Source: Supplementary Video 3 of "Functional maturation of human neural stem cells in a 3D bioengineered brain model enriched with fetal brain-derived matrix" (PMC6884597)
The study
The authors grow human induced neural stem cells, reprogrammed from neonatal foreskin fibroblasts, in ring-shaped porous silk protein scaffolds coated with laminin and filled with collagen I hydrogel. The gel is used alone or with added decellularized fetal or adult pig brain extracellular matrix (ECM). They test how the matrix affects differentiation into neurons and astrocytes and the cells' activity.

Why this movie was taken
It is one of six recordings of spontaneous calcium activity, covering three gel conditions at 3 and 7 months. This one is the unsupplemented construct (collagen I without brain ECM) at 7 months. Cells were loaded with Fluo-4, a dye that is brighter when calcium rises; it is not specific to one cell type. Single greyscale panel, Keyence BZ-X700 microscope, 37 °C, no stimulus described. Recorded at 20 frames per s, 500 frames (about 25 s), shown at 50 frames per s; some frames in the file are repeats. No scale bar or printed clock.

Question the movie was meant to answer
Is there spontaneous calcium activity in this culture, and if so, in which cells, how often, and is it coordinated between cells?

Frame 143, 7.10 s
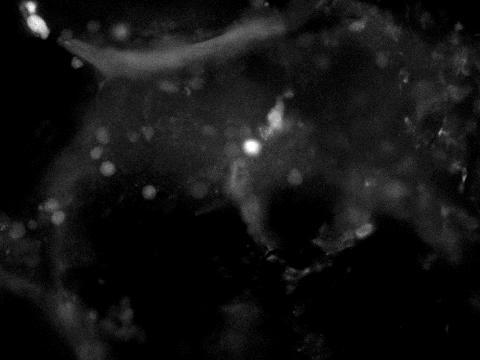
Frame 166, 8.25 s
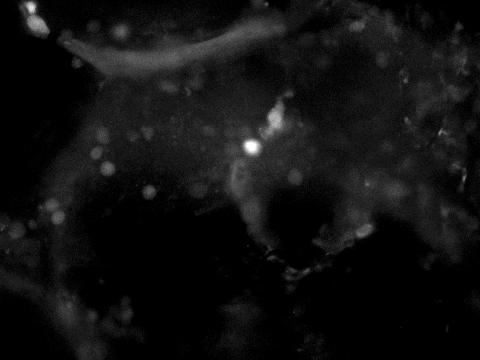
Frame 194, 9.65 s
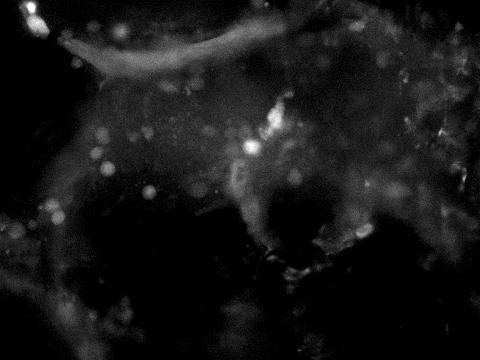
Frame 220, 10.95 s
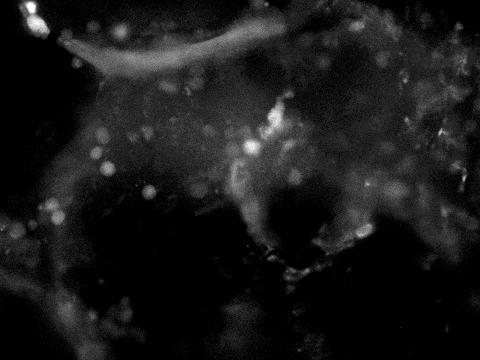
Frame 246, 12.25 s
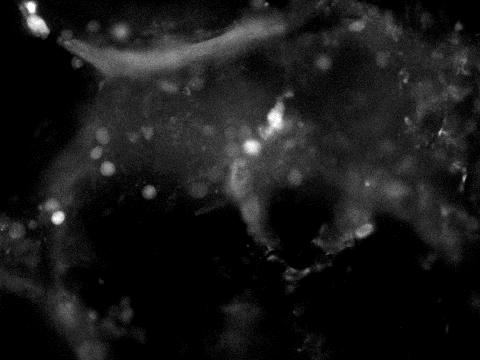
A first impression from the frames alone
Overlapping chain cells may pass through simple frequency ratios, with a 3:2 pattern for about three cycles. The notes call these rhythms independent, but the listed onsets show hidden order. Joint rises fall near 6.90, 8.20, 9.45-9.50 and 10.70-10.80 s. Between them the rounder cell rises twice (7.35 and 7.75; 8.65 and 9.05; 9.85 and 10.25 s) and the tapered cell once, about midway (7.55, 8.85, 10.10 s). That is three rounder cycles per two tapered cycles, repeated three times. Before it, 5.00 to 6.90 s holds four rounder and three tapered intervals, and near 13-15 s the intervals are about 0.4 and 0.8 s, close to 2:1. Weakly coupled oscillators can lock transiently at such ratios. A smooth speeding of one independent cell would also sweep through them, so locking is inference; lingering at 3:2 is what makes it worth testing.

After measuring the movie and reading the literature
Two cells' 3:2 rhythm fits independent clocks
Two overlapping cells really do flash three times against two for three rounds, but in this one pair the pattern is no longer than expected when one unconnected cell simply speeds up past the other.

Two overlapping cells in this seven-month culture brighten repeatedly, each with a fast rise and slow fall. Do they pull on each other's timing, as a run of three flashes against two would suggest?

First, what cannot be tested: there are no blockers, no electrode, and one pair watched for about 12 clean seconds. The tests that can be run came out against locking, but they are weak.

The movie had to be repaired. Each frame is scaled to its own brightest pixel, so the whole field dims when a bright cell fires; a motionless spot followed this gain with correlation 0.99. The file has 93 repeated frames, and near frames 6, 262 and 337 cells drop together as if time were missing. The main stretch avoids those jumps; the later 2:1 claim does not. Two separate unmixing methods then gave the same onsets.

The reader's counts hold. From 6.95 s the rounder cell completes nine intervals while the tapered one completes six, in three groups, although the last joint rise is over two frames apart.

The inference of hidden order is not supported. The rounder cell speeds up while the tapered one barely changes, so their ratio climbs from about 1.3 to 1.7 through 1.5. At a crossing, the phase difference turns around and looks flat. Dwelling at 3:2 lasted 6.35 tapered cycles; uncoupled surrogates with the same drift and scatter gave a median near 4.6 (p=0.12-0.16, or about 0.3 when other ratios are allowed). Neither cell's intervals depended on the other's phase.

Some measurements lean the other way. With a distant cell of similar period, the rounder one dwells at 3:2 for only 4.7 cycles and its phase is less concentrated. In other seven-month movies, 5 of 21 pairs exceeded their surrogates, more than chance, but 4 of those were over 200 pixels apart, so contact is not the common factor; shared timing faults may be. Only 1 of 21 dwelt as long as this pair, at 293 pixels. Simulated coupling was detected in 96% of runs when moderate, 56% when weaker and 12% when very weak. Feeble locking therefore remains open.

Drifting oscillators appear in both other seven-month movies opened and not in the three-month one. The paper reports such oscillations as spectra and clusters, without pairwise phase in the text and figures examined. The nearest paper opened, PMC4022488, shows slow period drift changing phase relations in truly coupled neurons; PMC5199196 shows how short records mimic n:m locking. What remains is a correct count with an ordinary explanation.

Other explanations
Transient weak 3:2 locking through synapse or gap junction: about 10%. For: short flat stretch, longer dwelling than with the distant cell. Against: tests 1-3 above, and no dwelling at the other ratios beyond chance. Strong coupling (0.2 in the simulation) is unlikely; weaker is not excluded.
Bleed-through creating joint rises: about 2%. Against: two unmixing methods agree, trace correlation 0.09, tapered signal just decays at isolated rounder onsets.
Shared timing or gain artefact making the pattern: about 3%. The artefacts are real, but gain was removed, a common time warp leaves phase ratios unchanged, and the window has no large jump. They do undermine the 13-15 s claim.

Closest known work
Nearest opened: PMC4022488 (passages): hybrid two-neuron circuits in which slow drift of one period shifts the pair between phase locking and slipping. Same: slow drift governs the apparent phase relation. Differs: known imposed coupling, 1:1, at least 20 cycles needed to call locking. Left as new here: only that two overlapping human cells in this movie show a 3:2 count for three rounds, which needs no coupling.
PMC5199196 (passages): short epochs, poor surrogates and sawtooth shapes give spurious n:m locking. Same trap; differs: LFP.
PMC5845705 (passages): human stem cell networks, Fluo-4, gap-junction blockers and synchrony; no n:m ratios in the passages read.
PMC5156917 (abstract only): driven high-order mode-locking of hair bundles.

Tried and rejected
Raw traces: rejected because of per-frame scaling. PCA and ICA: NMF was cleaner. A first onset threshold missed events of the top-left cell; lowered and rerun. Analysis across frame 262: rejected. Top-left and tapered 1:1 locking: rejected, relative phase wanders 0.39 to 0.95 to about 0.5 to 1.2 cycles. My first cross-movie count used cycles of the second-named cell, so '9.6 cycles' at 293 px is 6.4 slow cycles; a check replaces it, and 'far pairs dwell as long or longer' is narrowed to 1 of 21. Points 460,234 and 469,238 of Video 1 (9 px apart, 34-cycle 1:1) are likely one cell and were merged. Surrogates shuffle each cell separately, so they do not keep shared timing jumps; the time warp was not reconstructed. 'Artefact' here means apparent order from two drifting rates: the flashes are real.

